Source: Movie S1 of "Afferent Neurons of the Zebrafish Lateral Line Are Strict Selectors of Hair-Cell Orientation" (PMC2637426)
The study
Neuromasts, the superficial sense organs of the lateral line, contain hair cells of two opposite orientations. The authors label single afferent (sensory) neurons in living transgenic zebrafish larvae and image them together with the hair cells, to study which hair cells each neuron contacts.

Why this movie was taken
It follows the innervation of one neuromast in a quiescent state, that is, without drug-induced hair-cell killing and regeneration. The fish is SqET4 transgenic, with GFP in the hair cells (green). One afferent neuron carries membrane-targeted TdTomato (red), expressed mosaically from an injected HuC promoter plasmid. Yellow or orange is overlap of the two colours in the image. Single panel, seen from the top; the related figure shows maximal projections of confocal stacks (0.8 µm steps). The larva was held in agarose at 21°C; one image every 30 min for 10.5 h (22 frames). No clock or scale bar is visible in the frames supplied; hair-cell orientation is not marked.

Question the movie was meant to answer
How do the endings of a single afferent neuron, and their contacts with hair cells, behave over several hours?

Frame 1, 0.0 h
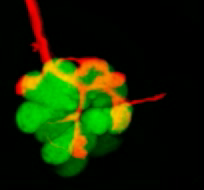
A neuromast detects water movement: deflection of a hair cell's apical bundle depolarises the cell, which releases glutamate from ribbon synapses at its base onto afferent endings, and the neuron carries the signal to the hindbrain. From other work, hair cells come in two opposite orientations and each afferent contacts several cells, largely of one orientation, while supporting cells slowly replace hair cells even without injury. The movie asks whether those contacts are fixed or keep being remodelled when nothing has been damaged.

Here the single TdTomato-labelled afferent arrives as a thick fibre bearing a small spur, then splits among the GFP-expressing hair cells into an arbor of slender branches. Several end in broad, bulbous or cup-like swellings that partly cover individual hair cells, probably sites of established contact, although overlap in a projection cannot prove synapses. Other hair cells lack a broad ending from this neuron; unlabelled afferents may serve them. The arbor also has fine twigs between cells and one thin process reaching beyond the hair-cell cluster, where no GFP-positive target is visible. That suggests an exploratory protrusion, but only later frames can show whether it moves. Dimmer hair cells may be younger, or simply lie deeper.

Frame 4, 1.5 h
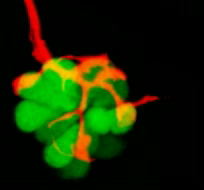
The afferent keeps its main branches and broad endings on the same hair cells while reshaping its periphery, so stable contact and active exploration coexist in one undamaged arbor. The hair-cell cluster keeps its arrangement, so moving targets do not explain these changes.

The neuron's own processes meet, or at least overlap, at 0.5 h: the inner side branch reaches the tip of a curved twig from the lower bulb, closing a loop across the hair cells. By 1.0 h the twig has drawn back and the loop is open, so meeting a branch of the same cell did not hold them together.

The process beyond the cluster bends, and its bright part shortens and thickens toward the end, with a faint trace past it by 1.5 h. This supports the earlier idea of an exploratory protrusion. A new twig grows from the proximal branch across a large hair cell, clear only at 1.5 h, and the inner side branch thickens. Even the endings are plastic: the lower bulb puts out a short point, and a rounded outer ending flattens to a tip.

Actin-driven filopodia and membrane ruffling probably power this within half-hour steps; whether synapses change cannot be seen here.

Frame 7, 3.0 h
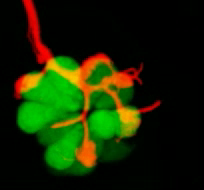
The afferent keeps sampling its surroundings with fine processes of very different lifetimes while its main branches and broad endings stay on the same hair cells. By 2.0 h the inner side branch has sent a hair-thin extension across a neighbouring hair cell to its outer edge; by 2.5 h it is gone, while the thicker branch behind it remains. The twig that appeared at 1.5 h on the proximal branch has gone by 2.0 h. In contrast, the curved twig from the lower bulb, present since the start, fades to a short remnant only by 3.0 h, and the slender strand along the cluster's upper margin is also lost only in the last half hour, when the outer ending sprouts a branched tuft beyond the hair cells. The upper cup meanwhile uncovers its hair cell: its central opening more than doubles in area between 1.5 and 3.0 h.

The speed suggests actin-based filopodia that probably retract unless adhesion or synaptic signals stabilise them; brief overlap with a hair cell therefore need not mean innervation. The process beyond the cluster has also persisted for 3 h, mobile but not fleeting.

The dim outer hair cell draws its outer edge into a fine point from 2.0 h. Newly formed hair cells are known to extend dynamic basal projections (PMC4441055), so this cell may be young.

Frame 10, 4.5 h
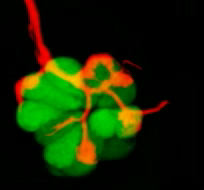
The afferent now remodels even a thick branch without losing its established endings. The inner side branch tapers by 3.5 h, collapses to a stub by 4.0 h, then regrows past its former reach with a split tip by 4.5 h. It had outlasted the hair-thin extension it sent out earlier, but its calibre was no guarantee of stability. Probably it lacks a stabilising contact, though no synapses are marked.

The branched tuft prunes to one process by 3.5 h, which arches outward and then thins. Fine twigs from the lower outer ending cross toward the dim neighbouring hair cell at 3.5–4.0 h and are gone by 4.5 h. The ending nearest the nerve's entry sends a twig over the adjacent hair cell, then along its outer edge, possibly testing a new partner. Within the upper cup, a strand divides the uncovered patch, so membrane is rearranged over a cell the neuron still covers. The long outer process persists and lengthens slightly.

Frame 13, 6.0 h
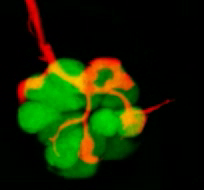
The afferent throws out its inner side branch and then trims it, while its cup spreads over a hair cell it already held. Between 4.5 and 5.0 h the branch grows more than a hair-cell diameter around a bright hair cell to the cluster's far margin. By 5.5 h it has withdrawn to a slightly swollen tip, and by 6.0 h to a thin curl with a side spur. Its base persists, so it may be gaining some anchorage, probably by adhesion to that cell's flank, but its tip is still searching.

In the upper cup, the small outer gap closes by 5.5 h and the inner gap shrinks. The strand across it is then reabsorbed, joining the two remaining openings. Membrane flow, probably actin-driven, is thickening coverage, though more coverage need not mean more synapses.

The entry-side twig I thought might be testing a new partner retracts without establishing a broad ending. The lower bulb narrows above a hooked foot, and the long outer process persists.

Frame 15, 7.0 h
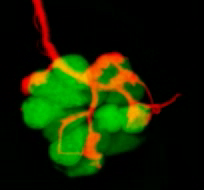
The afferent's own branches meet again, or at least overlap, while its cup gives up some of the coverage it had just gained. By 6.5 h a fine thread bridges the inner side branch's curl and the lower bulb, closing a loop over the bright hair cell. At 7.0 h it persists, straight with a sharp corner, as if under tension. The meeting at 0.5 h was open again by the next frame; this one has lasted two, so it may be better anchored, although a projection cannot prove touch or show which side grew.

A second thread links the upper cup's outer lobe to the base of the long outer process by 7.0 h, where a small knob has appeared. The cup's central opening widens by 6.5 h and its outer lobe thins, leaving notches at the margin. My reading of progressive thickening was too strong: coverage fluctuates over a hair cell the neuron keeps. The lower bulb becomes C-shaped and pushes a short twig over the dim cell below, probably more actin-driven sampling.

The dim outer hair cell beside the lower outer ending has become clearly brighter than at the start while the bright hair cells have faded slightly. It is probably a young cell accumulating GFP, with an outer edge still drawn to a point.

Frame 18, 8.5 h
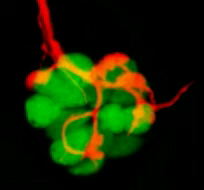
The afferent consolidates the loop between its own branches while still sending out new probes. The thread joining the inner side branch to the lower bulb thickens from 7.5 h, and by 8.5 h the loop is nearly even in calibre, with a small outward twig. It has now lasted five frames, which strengthens the idea that meeting steadied it, probably through adhesion and added membrane or cytoskeleton; fusion cannot be shown. Its sharp corner rounds out, so my suggestion of tension does not hold as a lasting state.

The upper cup's outer lobe spreads toward the long process by 7.5 h, forms a mesh, then fills much of the lower opening, again shifting coverage over cells already held. Spikes from the cup and the entry-side ending appear at 8.0 h and vanish by 8.5 h. At 8.5 h a hair-thin twig crosses the large hair cell near the one lost by 2.0 h, the lower outer ending points toward the dim neighbour, and the long process extends. The neuron probably keeps resampling the same neighbours.

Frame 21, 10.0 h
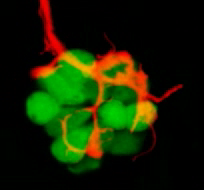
The afferent breaks the loop that looked consolidated, then nearly rebuilds it, so my reading that meeting had steadied it was too strong. The loop is whole at 9.0 h. By 9.5 h its middle has gone, leaving a stub on the inner side branch and a longer piece on the lower bulb. By 10.0 h both have regrown toward each other, the bulb's piece with a forked tip, leaving a narrow gap. The bulb thus now supplies the arm lying over the bright hair cell. Probably adhesion held the two sides, though severing of a fused branch is not excluded.

Probing intensifies elsewhere. The twig on the large hair cell is largely lost by 9.0 h, and filaments sprout from the upper cup and change each frame. The lower outer ending fills in over its hair cell, while a filament near it, short at 9.0 h and faint at 9.5 h, curves around the dim neighbour by 10.0 h. The lower bulb also sends twigs toward that cell. The cell itself has kept brightening and has rounded off its drawn-out outer point, as a maturing hair cell might. In other neuromasts, afferent contacts with newly formed hair cells are transient at first and lengthen with age (PMC4441055), so it is a candidate, not a proven partner. The long process persists but shortens and kinks.

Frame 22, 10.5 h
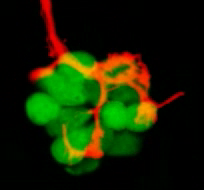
The afferent withdraws most of its recent probes, ending the movie on the hair cells it held at the start and with more coverage over one other. The filament around the dim neighbour, the lower bulb's twigs toward that cell and the cup's longest filament all vanish within half an hour. The dim cell, probed repeatedly, has gained no lasting ending from this neuron, but it is now more than half again as bright as at 0.0 h, so it may be too young to hold a contact rather than refused.

The loop stays open: both sides pull back and the gap widens. Yet the bulb's piece thickens at its bend, and its membrane over the bright hair cell spreads by about 40%. Some neurite has lain over that cell since 5.0 h, so a new contact there is possible, though overlap cannot show a synapse.

Established endings keep changing shape. The lower outer ending exchanges its inner spike for a broader sheet, while slits open in the cup's outer lobe. The ending nearest the nerve's entry looks smaller, but its hair cell also fades and blurs, so part of both may have left the imaged depth. The long process straightens.

Over 10.5 h, then, contacts persist while their membrane and the fine branches turn over. Without synaptic or orientation markers, the movie cannot show whether synapses changed or why these partners were kept.

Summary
In a neuromast, hair cells convert water movement into glutamate release onto afferent endings, and the afferent neuron carries the signal to the hindbrain. This movie shows one TdTomato-labelled afferent that keeps its main branches and broad endings on the same GFP-positive hair cells for 10.5 h while continually rebuilding the rest of its arbor. Many fine processes last one or two frames, such as the twig on a large hair cell (clear only at 1.5 h); others last hours, such as the strand along the upper margin (0–2.5 h). The inner side branch collapses by 4.0 h and regrows by 5.0 h. It meets the lower bulb's process briefly at 0.5 h and again from 6.5 to 9.0 h; that loop breaks by 9.5 h, nearly closes at 10.0 h and reopens. The cup-like upper ending uncovers its hair cell up to 3.0 h, then covers most of it again by 10.5 h, with reversals. One process reaching beyond the cluster persists throughout. The hair cells are not all static either: a dim outer cell brightens by more than half while the bright cells fade slightly. Actin-driven protrusion, with selective stabilisation by adhesion or synaptic signals, would probably explain the neuron's behaviour, but neither is labelled here.

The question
The endings of a single afferent are motile within half-hour intervals even without induced damage, yet their broad contacts stay on the same hair cells. The movie answers the question partly. The persistence is seen by comparing 0.0, 3.0, 6.0 and 10.5 h; the turnover is clearest at 0.0–1.0, 1.5–2.0, 3.0–4.5, 6.5–9.5 and 10.0–10.5 h. Most twigs crossing other hair cells leave no ending. The exception is the bright hair cell beside the lower bulb, overlain by neurite since 5.0 h and more widely at 10.5 h: a possible new contact. Overlap in projections cannot prove contact, and without synaptic or orientation markers the movie cannot show whether synapses changed or whether retained and rejected cells differ in orientation. The entry-side ending seems to shrink after 9.0 h, but its hair cell blurs then too, so real loss is uncertain. It follows one neuron in one neuromast.

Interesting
1. Two branches of one afferent form a loop twice (0.5 h; 6.5–9.0 h), once briefly and once thickening before it breaks. This could mean that self-avoidance is weak or delayed. The overlap is clear, but touch or fusion is uncertain. Faster high-resolution 3D imaging, with photoactivated dye in one branch, would test continuity.

2. The dim hair cell beside the lower outer ending is approached repeatedly (3.0–4.0 and 8.5–10.0 h) without gaining a lasting ending. It brightens steadily and draws its outer edge to a point (2.0–8.0 h) that later rounds off, so it is probably young; elsewhere, new hair cells extend transient projections and hold afferents stably only by about 15 h after birth (PMC4441055). Opposite orientation or service by another neuron remain possible. Labelling bundles, ribbons and a second afferent, with longer imaging, would separate these.

3. The process beyond the cluster outlasts most twigs although no GFP-positive target is visible. It may be anchored to supporting cells or another afferent. Its persistence is clear at this sampling; its partner is unknown. Labelling those cells, then ablating the process or its presumed partner, would test this.

